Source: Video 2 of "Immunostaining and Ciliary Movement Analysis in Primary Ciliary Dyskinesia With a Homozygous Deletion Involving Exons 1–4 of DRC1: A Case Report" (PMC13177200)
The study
The authors examine a 29-year-old man with chronic productive cough and sinusitis since childhood, using genetic testing, electron microscopy, immunofluorescence and high-speed video microscopy of airway cilia. He carries a homozygous deletion of exons 1–4 of DRC1, which encodes a central subunit of the nexin-dynein regulatory complex, an axonemal structure that regulates ciliary motility.

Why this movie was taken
It is the side-view high-speed recording of the patient's cultured ciliated cells; Video 1 is the top view, and Videos 3 and 4 are the matching views of normal controls. Epithelial samples came from endobronchial forceps biopsies. Cells were grown in air-liquid interface culture so that motion could be judged without secondary damage from inflammation or infection. Single panel; no fluorescent marker is described and the image looks like transmitted light. The file has 480 frames of 280 by 290 pixels; frame rate and scale are not given, and no clock or scale bar is visible in the frames shown.

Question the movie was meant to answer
How, if at all, do the cilia of these cells move when seen from the side, in terms of waveform, amplitude and beat frequency?

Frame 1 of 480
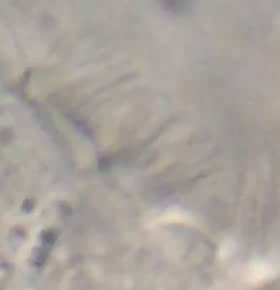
These are multiciliated airway epithelial cells from the patient, seen edge-on, with their apical membrane running obliquely between the granule-containing cell bodies and the fluid-filled lumen. Each cilium is built on a 9+2 axoneme: dynein arms slide neighbouring doublet microtubules, and the nexin-dynein regulatory complex (N-DRC) links those doublets, helping to turn sliding into bending and to coordinate which dyneins are active. In healthy airway, this gives a stiff, nearly straight effective stroke and a curled recovery stroke, many times per second, which moves mucus. DRC1 helps form the base of the N-DRC, so its loss would be expected to leave the motors present but poorly coordinated; in other DRC1-deficient patients cilia often still beat, with reduced amplitude or a stiff waveform. The side view tests this because it exposes bending along the shaft.

At this moment the cells carry long cilia that project from the apical border into the lumen, so the deletion has not prevented ciliary assembly. The shafts or small bundles lean in broadly the same direction, mostly straight or gently curved, with some apparently gathered together near their bases. One frame cannot say whether they are immotile or caught mid-stroke; that needs the following frames.

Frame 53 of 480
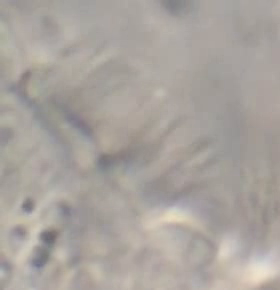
The patient's cilia are motile: the shafts change angle and regroup while the apical membrane and cytoplasmic granules stay put, so the motion belongs to the cilia and not to drift of the cell. This answers the question left open at the first frame, and indicates that at least some axonemal dyneins still generate force without intact DRC1.

The outer shafts of the tuft near the upper cell border make one slow cycle: they lean toward the middle tuft near frame 15, are pulled back near frame 31 with steep bases and outer parts still arching forward, and return by the end. That tuft's lower shafts barely join in and stay extended toward the middle tuft's tips. In the middle tuft, shafts stand more upright through the middle of the interval, then lean again much as they began, fairly straight and swinging from their bases. No deeply curled recovery stroke appears.

A stiff, reduced bend would fit poor control of doublet sliding by a defective N-DRC, but that is an inference. The shafts move only slightly from one frame to the next, so this is a real slow swing and not a fast beat seen at intervals; without a frame rate it still gives no frequency.

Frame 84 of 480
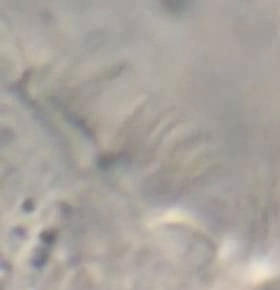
The patient's upper tuft makes a sustained lift away from its neighbour, as expected if dynein activity still switches between opposing sides of the axoneme without intact DRC1. Its outer shafts turn back near frame 57 and stand most raised near frame 79, about 48 frames after their previous lift. This time the lower shafts go with them, so a gap opens between the two tufts and is still open at the end. The apical border and granules stay fixed.

The cilia are not uniformly rigid: several now curve gently along their outer length, which softens my earlier "fairly straight" description, though no deep recovery curl is captured. Different tufts point at different angles, fanning apart now. That could mean poor coordination, but normal metachronal waves also put neighbours out of phase, so it is not evidence of a defect by itself.

A refractile point near the tips barely shifts before fading. If it is luminal debris, it was not swept away steadily, but it may be overlapping tips or have left focus. Amplitude and frequency remain unmeasured.

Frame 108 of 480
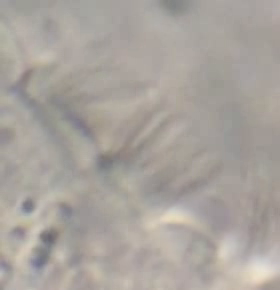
Over this interval the patient's cilia make what looks like one sustained swing, suggesting that dyneins on one side of the axoneme dominate for a whole phase without N-DRC function. The tuft near the upper cell border lowers its tips progressively toward the neighbouring tuft, which leans the same way, as do the shafts beyond it. This shared direction weakens my impression that the tufts move without a common phase: some coordination, probably hydrodynamic, persists.

The middle shafts also change shape, from gently curved in their outer parts to straight and nearly parallel. Bends therefore form and relax, and this straight phase could be the effective stroke, though its direction alone cannot prove that. The excursion still looks modest and no deep curl appears.

A refractile point reappears where the tips of the two tufts converge, which favours overlapping tips or adherent material over freely swept debris. The swing advances smoothly frame by frame, so it is unlikely to be an aliased faster beat, but its duration in seconds is unknown.

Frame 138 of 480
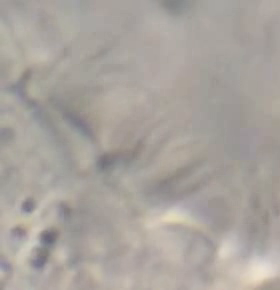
The patient's cilia reverse the swing seen in the last interval, so dynein activity must be switching to the opposing doublets even with N-DRC function presumably lost. The upper tuft, which began low with its tips meeting its neighbour's, lifts away: its outer shafts are most raised near frame 121, about 42 frames after their last lift, and its lower shafts follow near 130. The middle tuft gathers into a steeper, tighter bundle at nearly the same time, then leans back and spreads while the upper tuft's lower shafts remain raised, leaving a gap between them. This looks like a phase lag: compatible with a metachronal wave, but also with imperfect coordination.

As the middle shafts lean back, they bend near their bases and curve gently beyond, where earlier they were straight. Bends can therefore form along the axoneme, perhaps as part of a recovery stroke, although still without a deep curl.

The refractile point shifts toward the apical border as the upper shafts leave, then fades. Moving with the beat favours material held at the tips, or bundled tips, over free debris. Frequency is still unresolved without a frame rate.

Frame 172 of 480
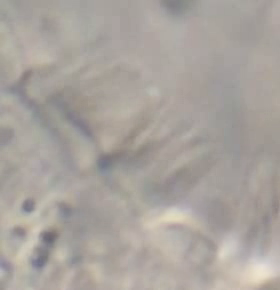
The patient's upper tuft now splits its behaviour: its outer shafts complete another lift while its lower shafts do not follow, so cilia a short distance apart keep different rhythms, perhaps because dynein switching is less well coordinated without normal N-DRC function. Near frames 160–163 the outer shafts have steep bases and outer parts that still arch toward the middle tuft, about 42 frames after their last lift. The lower shafts meanwhile come down across the gap, reach the middle tuft's tips and stay extended there.

The middle tuft, spread and bent near its bases at first, straightens into steeper, nearly parallel shafts and holds that shape to the end. Bends therefore form and are cleared along the axoneme, so these cilia are not simply rigid rods, although no deep curl appears. The lower shafts had also met the middle tuft around frame 108, so they take about 60 frames per swing here, longer than the outer shafts.

The refractile point returns where the lower shafts reach the middle tips, brightens and then shifts only slightly. Its recurrence revives tip overlap as an explanation, alongside adherent material that may hold those tips.

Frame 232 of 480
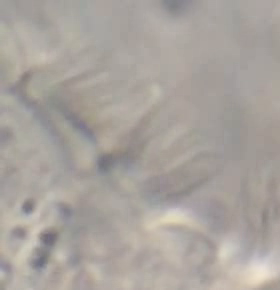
The patient's upper tuft goes through about one more swing and returns near its starting arrangement, so without intact DRC1 the axonemes still sustain a repeating bend. Outer and lower shafts lift together this time, near frames 198–201, and the lower ones are back at the middle tuft's tips by about 225, while the outer ones return more slowly. The middle tuft stays straight and bundled at first, leans over and spreads by mid-interval as the upper shafts lift, then its nearest shafts steepen again. The lower shafts have now met the middle tips around frames 108, 169 and 225, nearly 60 frames apart, whereas the outer shafts' lifts come 38–48 frames apart; the swing is gradual enough between frames to be real, but there is no frame rate to convert it.

The return is not exact. The middle shafts, nearly parallel at frame 172, now fan out: the nearest rise steeply, while those farther along lie lower and curve near their tips. Bending therefore reaches the distal axoneme, but no deep recovery curl appears. This spread could be local metachrony or uneven dynein control.

The refractile point drifts toward the apical border as the upper shafts lift, then back outward as they return, favouring material coupled to these tips over free debris.

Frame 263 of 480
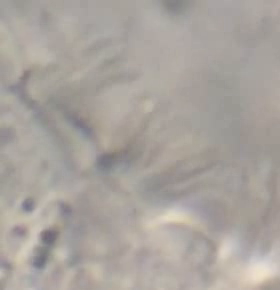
The patient's upper tuft makes the opposite half of the swing, its outer shafts reaching their most raised position near frame 249 and its lower shafts following near 260. The outer lift comes about 48 frames after the previous one. This fits alternating dynein activity without normal N-DRC function, with a delay along the tuft that could be a short metachronal wave.

The lift is not that of rigid rods: early on, the upper tuft's outer shafts arch toward the middle tuft, then point outward and hold there. The distal axoneme may lag as a bend travels tipward, or be held back by fluid drag. This is among the clearer curvatures so far, but still not a deep recovery curl. The middle tuft's nearest shafts stay steep during the lift, while its farther shafts change from curved to straighter and remain low, so the tufts are again out of step.

The refractile point fades, then returns closer to the cells beside the nearest middle shafts while the upper tuft is raised. That weakens overlap between tufts and favours material held at the tips, or tips bundled within one tuft.

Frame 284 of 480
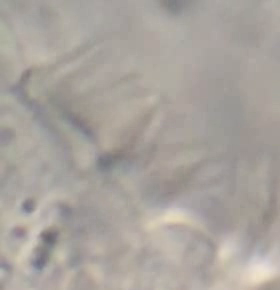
The patient's cilia keep bending, but shafts on the same apical border now do different things, so the beat is less uniform than a simple swing of whole tufts. The upper tuft returns toward its neighbour until about frame 276 and arches over, then fans out: its outermost shafts finish straight and raised, starting the next lift, while those nearer the middle tuft lean toward it. The lower shafts' approach is only partial, so the reach of the swing varies from cycle to cycle.

The nearest middle shafts bow along their length, then straighten into a tight, steep bundle. A bend is therefore formed and cleared with little change in angle at the base, perhaps as dynein-driven sliding shifts along the axoneme, although drag or tethered tips could also bow them. The farther shafts rise progressively. There is still no deep recovery curl.

The refractile point dims during the bowing, then reappears slightly farther into the lumen at the straightened tips. Moving with the tips favours bundled tips or adherent material, perhaps mucus, over free debris.

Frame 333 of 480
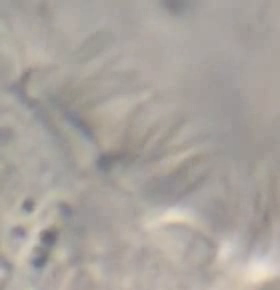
The patient's upper tuft makes a full beat: its outer shafts lift near frame 296, about 47 frames after the last lift, swing back toward the middle tuft until about 322, and are lifting again at the end. At the height of the lift their bases stand steep while their outer parts still arch forward, so the distal axoneme lags as the base reverses. The lower shafts lift briefly with them near 297, then come back until they reach the middle tips. The outer shafts' rhythm is therefore fairly steady at roughly 38–48 frames, showing that dynein activity can still alternate regularly without normal N-DRC function.

The nearest middle shafts meanwhile stay steep and bundled with little change in angle, then loosen into a fan of separate, gently curved shafts as the upper tuft's lower shafts lean toward their tips. Such limited excursion would fit poorly regulated doublet sliding, but tethered tips could restrain them too. The refractile point shifts outward as the lower shafts return and dims only late, which keeps adherent material plausible. No deep recovery curl appears.

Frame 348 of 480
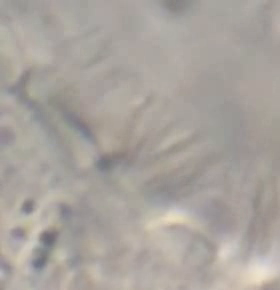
The patient's upper tuft lifts away in sequence, with its outer shafts leading. Their bases are already steep near frame 339, about 43 frames after the previous lift, with outer parts curving toward the middle tuft; by the end these shafts are straighter and starting back. The lower shafts still reach the middle tips until about 338, curve over near 341–343, and then clear, opening a gap by the end. The delay of about 10 frames along the tuft fits a short metachronal wave or hydrodynamic coupling. The shafts bend before they clear, as in earlier lifts, consistent with a bend travelling tipward or with drag on the distal axoneme.

The nearest middle shafts barely swing meanwhile; they draw from a loose, curved fan into a straighter, steeper group, and the farther ones stay low. Adjacent cilia thus again move by different amounts, which would fit uneven dynein control without normal N-DRC function, but also tethering or phase lag.

The refractile point shifts slightly toward the apical border as the upper shafts lift, and stays by the middle tips after they leave, again favouring attached material or bundled tips.

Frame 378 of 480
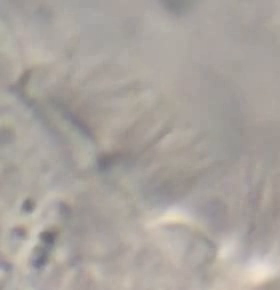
The patient's cilia swing back the other way: the upper tuft's lower shafts come down across the gap that had just opened, while the nearest middle shafts lean away over the same frames. Both tufts thus move in the same direction, which fits hydrodynamic coupling that persists despite presumed loss of N-DRC function. The middle shafts are bowed near frame 353, lower through about 358–368, and finish straight and more inclined. As in earlier swings, a bend forms and is cleared, with a modest change in angle and no deep recovery curl.

The upper tuft does not move as one unit. Its outermost shafts stay extended until the mid-360s, then are pulled back again by the end with steep bases and arching outer parts, about 40 frames after their last lift, while the lower shafts remain down against the middle tips. As around frame 163, the lower shafts do not follow this lift.

The refractile point moves outward into the lumen as the lower shafts return, then stays at their tips as the middle shafts leave. This weakens my view that it is attached to the middle tips; overlapping tips or a strand of mucus touching both tufts now seems more likely.

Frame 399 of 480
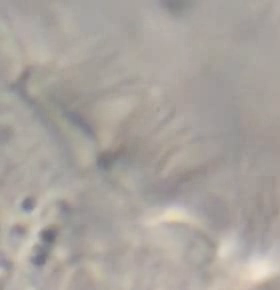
The patient's middle tuft reverses again: its nearest shafts, low and inclined until about frame 385, rise between roughly 389 and 392 and end steep and bowed toward the upper tuft. The upper tuft's lower shafts move little meanwhile, staying extended as a nearly straight bundle, so the tips meet while a wedge-shaped space stays open between the bases. The upper tuft's outer shafts, arched and pulled back near 380, swing forward again over the same frames, opposite to the middle tuft. The shared direction seen in the last interval is therefore not maintained, and coupling between the tufts looks intermittent.

The rising shafts are curved and the farther ones fan out with bent outer parts, so axonemal bending, presumably dynein-driven, does reach the distal shaft. The arc is shallow, though, and no deep recovery curl appears. Weakly coordinated doublet sliding without normal N-DRC function could explain this, but so could tips held together.

The refractile point stays at the upper shafts' tips and brightens as the middle tips approach, again fitting tip overlap or a mucus strand rather than material carried by the middle tuft.

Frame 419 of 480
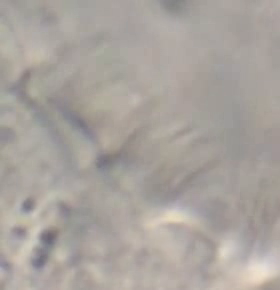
The patient's two tufts now part in opposite directions, so the shared swing seen around frames 348–378 is lost again and any coupling is intermittent. The upper tuft's lower shafts, extended across the wedge at frame 399, arch by about 406–409 and then stand farther from the middle tuft, fading late through blur or loss of focus. Meanwhile the nearest middle shafts relax from a steep bow into a more inclined, nearly parallel array by about 409–412, and those closest to the gap look straighter and somewhat steeper by the end. The bend is thus still formed and cleared over a modest arc without a deep recovery curl. Uneven dynein control without normal N-DRC function could cause this, but so could an ordinary phase difference.

The refractile point drifts gradually toward the apical border, into the gap, as the upper shafts leave it. It made the same move during earlier lifts, so it is probably a particle or mucus strand coupled to these shafts; its motion does not demonstrate effective clearance.

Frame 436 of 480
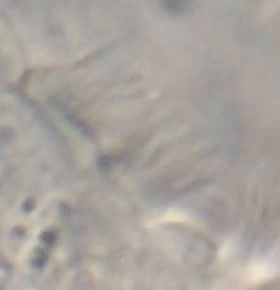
The patient's upper tuft swings back toward its neighbour while the middle tuft leans away ahead of it, so the two again move in the same direction. Hydrodynamic coupling could produce this, but it has come and gone before. The upper shafts reappear as shallow arches near frame 422, straighten through about 425–430, and by 436 form a spread array whose lower members reach into the gap. Dynein-driven sliding thus still builds and clears bends, presumably without normal N-DRC function. The middle shafts become curved and more inclined by about 427, then settle lower and more loosely fanned. The excursion is again modest, with no deep recovery curl.

The refractile point stays still until about frame 427, then moves outward into the lumen as the upper shafts approach, retracing much of its earlier drift toward the border. Repeated shuttling in step with the upper tuft fits tethered mucus or touching tips, and no net clearance is shown.

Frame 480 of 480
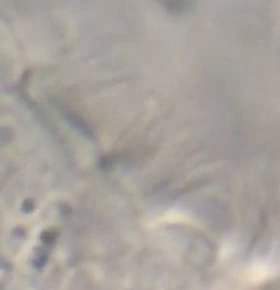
The patient's upper tuft finishes its return by about frame 451 and then lifts once more, so axonemal bending continues to the end despite presumed loss of N-DRC function. Its lower shafts stay extended through about frame 451, arch near 458, stand shorter and steeper by 465 and have largely cleared by 473; faint, straighter shafts reappear at 480. The nearest middle shafts are faint late, but some look steeper beside the gap, which would fit a phase lag with weak coupling.

The refractile point shifts back toward the apical border as the upper shafts leave, repeating its movement near frame 419. That further favours tethered mucus or material coupled to the beat over a particle being cleared.

Overall, the cilia are motile and bend along their shafts. The upper tuft's outer shafts keep a fairly steady rhythm, eleven lifts about 44 frames apart, while its lower shafts follow only eight of them and the middle tuft moves less and more slowly. Shaft direction changes by only about 20° per swing in the upper tuft and 10–15° in the middle tuft, with no deep recovery curl. This fits poorly regulated dynein sliding, but only the control side view can establish reduced amplitude, and frequency in hertz needs the frame rate.

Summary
These multiciliated airway cells build long cilia whose axonemal dyneins slide doublet microtubules. The N-DRC, which contains DRC1, normally helps restrain and coordinate that sliding into a bend. The patient's cilia are assembled at frame 1 and move throughout, while the apical border and granules stay fixed, so some dyneins evidently still work. The outer shafts of the tuft near the upper cell border lift away from the middle tuft eleven times (near 31, 79, 121, 163, 201, 249, 296, 339, 380, 424 and 469), a fairly steady cycle of 38–48 frames. The lower shafts of the same tuft join eight of these lifts and stay extended through those near 31, 163 and 380. The middle tuft swings less and more slowly, sometimes with the upper tuft (348–378, 427–436) and sometimes against it (399–419). At the height of a lift the bases are steep while the outer shafts still arch forward (31, 163, 297, 339), so these are not rigid rods. Poor N-DRC control could explain the small, uneven swing, but the movie does not show the molecular cause.

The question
The movie largely answers it. The cilia clearly move. The waveform is an alternating swing with shallow bends that reach the outer shafts; I saw no deeply curled recovery stroke. The amplitude is small: shaft direction changes by about 20° per swing in the upper tuft and 10–15° in the middle tuft. The same measurement on the control side view (Video 4) gives about 65° in its most active tufts and about 30° in another, and control shafts sweep from upright to strongly bowed over the border. So the patient's amplitude is reduced in this pair of fields, although one field each cannot describe the whole epithelium. The beat is slow in frames, about 44 per cycle in the upper tuft's outer shafts against a sharp 14 in the control side view, and movement between consecutive frames is smooth, so aliasing is unlikely. If both were recorded at the same rate, the patient's beat would be about three times slower; the rate is not given, so hertz remain unknown. Other DRC1 patients had reduced amplitude with normal frequency [PMC9298917], or a mix of stiff, reduced-amplitude, immotile and normal cells with a lower mean frequency [PMC10224902].

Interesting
1. The upper tuft's lower shafts miss the lifts near 31, 163 and 380, each time with their tips extended to the middle tuft's tips, where the refractile point sits. Contact or mucus may hold those tips so that they skip a beat; independent dynein timing is the alternative. Confidence is moderate for the skipping and low for its cause. Mucolytic washing while tracking single shafts would test it.

2. The refractile point shuttles repeatedly, toward the apical border when the lower shafts lift (near 128, 200, 255, 350, 420, 470) and outward when they return, without being carried away. Tethered mucus may load the cilia and limit their swing, though overlapping tips remain possible. Confidence is moderate for the coupling and low for its identity. Mucin labelling and tracer beads would separate these.

3. The upper shafts' bases reverse before their outer parts follow. This could be a tipward-travelling bend or passive drag. Confidence is moderate for the lag and low for its cause. Curvature tracing along single cilia, repeated in media of different viscosity and in controls, would help.

